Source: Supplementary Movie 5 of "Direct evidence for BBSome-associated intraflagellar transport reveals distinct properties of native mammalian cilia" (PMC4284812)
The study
The authors deliver fluorescently tagged proteins by adenovirus into the nose of mouse pups and image cilia of olfactory sensory neurons in freshly dissected, living olfactory tissue. They examine cilium organisation, intraflagellar transport (IFT, motor-driven traffic of protein particles along the cilium) and its possible cargoes.

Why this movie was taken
It is part of the work on BBSome proteins, which are linked to Bardet-Biedl syndrome. One BBSome protein, BBS4 (mCherry), and one IFT-B protein, IFT88 (GFP), are expressed together. Three panels show the same field: left, BBS4:mCherry in grey; middle, merge (BBS4 red, IFT88 green, overlap yellow); right, IFT88:GFP in grey. The surface of the tissue is viewed face-on by TIRF microscopy at 35 °C. The general methods give 200 ms exposures for 2-3 min; the frame interval of this two-colour file is not stated and no clock is printed. A scale bar is drawn, but its length is not given. 200 frames.

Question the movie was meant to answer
Where are the BBS4 and IFT88 signals in these cilia, does either move over time, and how do the two signals relate to each other?

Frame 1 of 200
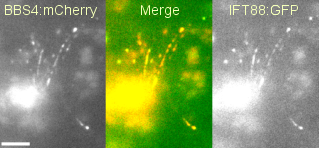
An olfactory sensory neuron ends at the nasal surface in a dendritic knob, from which many long cilia spread out carrying the odour-detection machinery. Cilia make no protein of their own, so the neuron must import and move components along the axoneme. In other ciliated cells, kinesin-2 carries IFT trains outward and dynein-2 returns them; IFT88 is a core IFT-B subunit. BBS4 belongs to the BBSome, an adaptor complex thought to ride these trains and help move membrane proteins, particularly out of cilia. Co-expressing the two tests whether BBS4 travels with IFT in these cilia.

Here the intense glow is probably a knob and the dendrite beneath it, holding a large pool of both proteins; it is too saturated to judge whether they associate there. Several cilia extend from it, and along them BBS4 and IFT88 are concentrated in spots and short streaks rather than spread evenly, as expected of discrete particles. Most contain both proteins, though their ratio varies: one long cilium is relatively richer in BBS4, while a few isolated spots are mainly IFT88. Bright spots at the far ends of some segments may be ciliary tips, where trains turn around. Overlap in one frame does not establish co-transport; that requires the two signals to move together.

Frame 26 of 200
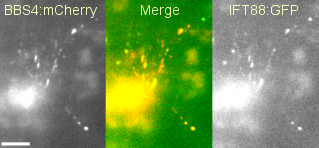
BBS4 and IFT88 are now seen travelling together, which is stronger evidence for a shared train than overlap alone. In the cilium left of centre, one elongated particle carrying both proteins advances steadily toward the knob, covering a similar distance in each step after about frame 9. Nearby IFT88-rich spots barely move, so tissue drift cannot explain this. Such directed inward travel is probably dynein-2-driven retrograde IFT with the BBSome aboard.

In the long cilium leading to the bright outer spot, BBS4-rich material with weaker IFT88 appears to move outward and join that spot by frame 18, leaving a sparser stretch behind it. This fits kinesin-2-driven delivery to a tip, though individual particles are hard to follow between these samples.

The bright end spots there and on the separate lower cilium persist while particles along the shafts rearrange. They may be tip pools or stalled trains; the stationary IFT88-rich spots show that not all IFT88 is moving or carries obvious BBS4.

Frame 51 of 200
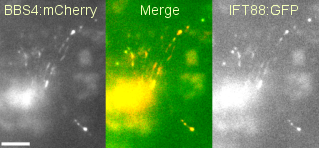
BBS4 and IFT88 are now being carried together in both directions, so bidirectional IFT trains probably take the BBSome out along these cilia and bring it back. Left of centre, two particles containing both proteins draw level and pass. One continues toward the knob in even steps through frame 39, while its neighbour pauses and then seems to shift outward, though its identity is less secure between samples. Their slightly offset paths suggest adjacent cilia or opposing trains on one axoneme, which this resolution cannot separate.

Along the bundle leading to the bright outer spot, a BBS4-rich streak with weaker IFT88 moves toward the knob from about frame 34 to 51, adding inward traffic to the outward delivery seen earlier.

In the separate lower cilium, the inner stretch empties while beads containing both proteins remain close to the persistent end spot. Net delivery there followed by queuing is plausible, but loss from the TIRF plane could also hide the shaft. The isolated IFT88-rich spots remain stationary.

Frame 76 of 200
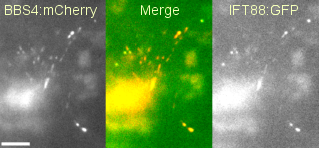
Many BBS4-bearing particles are now shuttling at once, with opposite directions resolved close together. Between frames 68 and 76, two BBS4-rich particles in the long bundle move inward side by side, while a neighbouring pair closer to the left-hand cilia shifts outward. Tissue drift cannot produce this, so opposing motors on adjacent axonemes or crossed tracks are likely. IFT88 is only weakly detectable on many of these particles. Differing expression and detection could explain that, so it is not evidence that BBS4 moves without IFT.

In the separate lower cilium, BBS4 material gathers at the inner bend of the emptied shaft and separates around frame 60: one particle heads for the end spot while a brighter one climbs away toward the out-of-focus patch, and a second climbs after it from about frame 70. Neither climbing particle comes from the end spot, so this is not export from it. Two cilia diverging from a shared, deeper starting region would explain it, as would one train splitting. Closer to the end, beads containing both proteins gather into one stalled spot.

The bright outer spot lengthens as trains reach it near frames 55 and 68, then divides into two double-labelled pieces, so it exchanges material. The smaller spot just beyond it ends a neighbouring track, which was supplied separately around frame 15. Each is probably the tip pool of its own cilium.

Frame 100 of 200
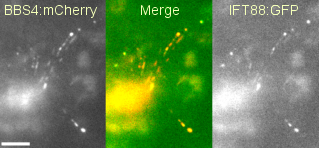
Outgoing and returning IFT trains now share the long bundle, and both proteins can be followed on its brightest particles. A bright BBS4 particle leaves the bundle's inner part and moves outward at a fairly steady pace through frame 92, with IFT88 at matching positions. A second runs outward just ahead on a parallel path, probably in a neighbouring cilium. Meanwhile, small particles leave the persistent outer spot toward the knob. By frame 100 this opposing traffic forms a beaded chain, where identities are hard to keep. Since the spot survives while releasing material, it may be a dynamic pool or turnaround site.

In the left-hand cilia, a double-labelled particle travels steadily inward from about frame 84, strengthening the case for retrograde co-transport.

In the lower cilium, the two BBS4 particles that left the bend keep climbing and the first reaches the out-of-focus patch by about frame 96. Others run the opposite way, from the bend toward the end spot, and one is drawing close to the inner bead as a short streak by frame 100. Both kinds move at about the pace of outgoing trains in the long bundle, so both may be anterograde traffic from the bend. The isolated IFT88-rich spots stay still.

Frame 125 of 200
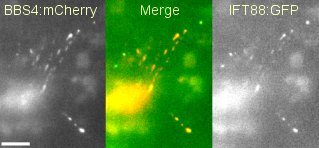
The persistent double-labelled pools in these cilia behave as exchange points, both receiving trains and releasing them. In the long bundle, the bright outgoing train carrying BBS4 and IFT88 passes an incoming one near frame 107 and fuses with the bright outer spot by about frame 121, while the incoming one continues toward the knob at an unchanged pace. On the neighbouring track, another outgoing BBS4 particle reaches the smaller spot beyond by about frame 112. This makes a permanently stuck aggregate less likely.

In the separate lower cilium, faint BBS4 particles run to the inner bead at about frames 102 and 112. That bead, stalled until then, draws out and from about frame 110 moves away from the end spot at a steady pace, leaving a smaller bead behind. IFT88 stays with both pieces. The departing bead is slower than the particles running toward the end spot, just as returning trains in the long bundle are slower than outgoing ones. The end spot is therefore probably a tip and this a retrograde departure with train splitting, though particle exchange where they meet could look similar.

The bright double-labelled bead beside the knob stays in place but dims and elongates. It may be a loading pool near a ciliary base, but the knob's glare hides its connections. The isolated IFT88-rich spots remain immobile.

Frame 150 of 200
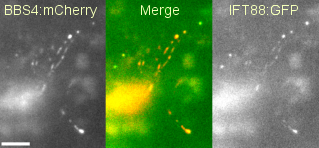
The trains keep loading at the knob and leaving the distal pools, with departure speeds that differ between cilia. Beside the knob, the BBS4 and IFT88 bead draws out, compacts, and from about frame 142 a faint BBS4 particle advances outward beyond it. This strengthens the case for a basal loading pool. In the long bundle, outgoing BBS4 streaks meet incoming ones in a crowded mid-region at about frames 137 to 140. Both sets keep their direction and pace afterwards, so trains are passing there, not reversing. In the left-hand cilia, paired BBS4 particles move inward abreast, probably on adjacent axonemes.

In the separate lower cilium, the bead that left the end region keeps moving steadily away from it and reaches the inner bend by about frame 150, with a fainter particle following from about frame 137. The persistent end spot meanwhile grows a tail, suggesting more material is leaving or queuing.

IFT88 on the lower leading bead fades faster than BBS4 and is barely visible at the bend. Moving particles elsewhere lose much less IFT88 over this interval, so bleaching alone does not explain it. The bead is also losing BBS4 as it reaches the bend and may be leaving the TIRF plane, where the shallower GFP excitation would fail first; some IFT88 leaving the train is another possibility. The knob cannot settle this because its core was saturated.

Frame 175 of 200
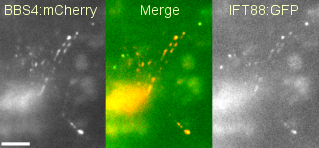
IFT trains carrying BBS4 keep running in both directions. In the inner long bundle, an outgoing and an incoming particle appear to meet at frame 154 as one brighter spot, then separate by frame 158. The outgoing one continues outward, while the other steadily approaches the streak beside the knob, each at the pace it had before. They therefore pass without stopping, on adjacent cilia or on one axoneme; in Chlamydomonas, outgoing and returning trains use different tubules of the same doublet [PMC11770126]. IFT88 still marks the brightest mid-bundle particles, so co-transport remains supported despite the fading GFP. In the left-hand cilia, one BBS4 particle moves inward from frame 163 as another shifts outward.

In the separate lower cilium, the leading bead halts at the inner bend, stretches and fades as its follower moves in behind it, perhaps leaving the imaged plane there. The end-spot tail condenses into a bead, then draws out away from the persistent spot, consistent with gradual departure. A faint BBS4 particle descends from the out-of-focus patch toward the same bend, at about half the pace of the particles that climbed earlier. Slow traffic thus converges on the bend from both sides, as expected if it lies on the proximal side of two cilia, although a single curved cilium is not excluded.

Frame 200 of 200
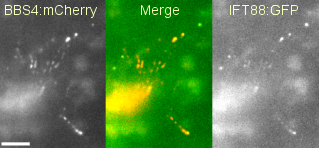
BBS4 is still being delivered and returned on IFT trains, and this last interval gives clean runs in both directions. In the long bundle, a bright particle carrying BBS4 and IFT88 moves steadily outward and reaches the outer pool by about frame 200, while other particles stay crowded at mid-bundle, behind a thinner outer stretch. In the left-hand cilia, one particle advances toward the knob in even steps from about frame 179, joined by a second abreast; IFT88 is faintly visible at their positions.

In the separate lower cilium, two faint BBS4 particles descend in turn along a curved path from the out-of-focus patch to the bend, as a bead moves slowly and steadily away from the end spot and the end spot lengthens into a chain. Both movements have the slower pace of returning trains, which supports a base near the bend, out of focus, and a tip at the end spot. The path above the bend could then be a second cilium, but no base is visible to confirm it.

The isolated IFT88-rich spots have moved only with the slow drift of the tissue. Overall, BBS4 behaves as a frequent IFT passenger: IFT88 is still detectable at about three-quarters of moving BBS4 particles, though its fading signal prevents saying that every one carries it.

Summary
Olfactory cilia cannot make protein, so the neuron moves components along them on IFT trains. Here BBS4 and IFT88 concentrate in particles along cilia spreading from a bright region, probably a dendritic knob. By frame 26 a particle carrying both proteins runs toward the knob. By frame 51 BBS4 traffic runs both ways, and opposing particles then pass repeatedly in the long bundle without changing pace. There, one bright train goes out in about 50 frames (70 to 118) and another comes back in about 100 (85 to 182). The bundle contains at least two tracks, each ending in its own persistent spot. The brighter outer pool exchanges material: double-labelled particles join it around frames 18, 121 and 200, and others leave it before frame 100. In the lower cilium, particles run quickly to the end spot, and beads leave it slowly from about frame 110. Other particles climb from its inner bend to an out-of-focus patch, and slower ones return. IFT88-rich spots move only with slow tissue drift. IFT88 signal on moving particles falls by about half over the movie, while their BBS4 signal holds.

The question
BBS4 and IFT88 largely share discrete particles and persistent pools along the cilia, plus the saturated knob region, where association cannot be judged. Both move, in both directions. Frames 9–39 best show paired inward travel, frames 70–121 and 140–200 paired outward travel, and frames 84–107 opposing traffic. Moving together supports BBS4 riding IFT trains, more strongly than overlap alone.

The movie answers this clearly for location and co-transport, but only partly for how complete the association is. IFT88 is detectable at about four-fifths of BBS4 particles, against fewer than half of positions displaced nearby, and brighter BBS4 particles tend to carry more of it. It is weak on many, increasingly so later, and some IFT88 spots show little BBS4. Speeds need a frame interval; binding and cargo are not tested.

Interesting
The IFT88-rich spots stay bright while IFT88 on moving particles fades, and faint signal appears in the BBS4 channel at some of them. At least one sits at the top of the display range, so a modest fade there could be hidden. They may be autofluorescent debris rather than stalled IFT; I am moderately confident they are not active trains. Imaging uninfected tissue and photobleaching the spots would test this.

The outer pool receives and releases particles yet persists, and no train was seen to run past it on its own track. The smaller spot beyond it ends a neighbouring track with its own deliveries. Both are probably ciliary tips where trains turn around; I am confident of exchange and fairly confident of tips, although a waiting point where the axoneme thins is not excluded. Bleaching a pool and following its recovery, with a membrane marker to find the tip, would distinguish these.

Direction and pace give a clue to polarity in the lower cilium. In the clearest bundle track, whose base is at the knob, outward trains move about 1.6 times faster than inward ones. In the lower cilium, traffic is mostly fast away from the bend and slow toward it, on both sides. The slow beads may therefore be ordinary retrograde trains, and the bend the hidden base of two cilia. Confidence is moderate for the end spot as a tip and low for two cilia, because the speed difference does not hold on every track in the field. A base or membrane marker and kymographs across many cilia would settle it.

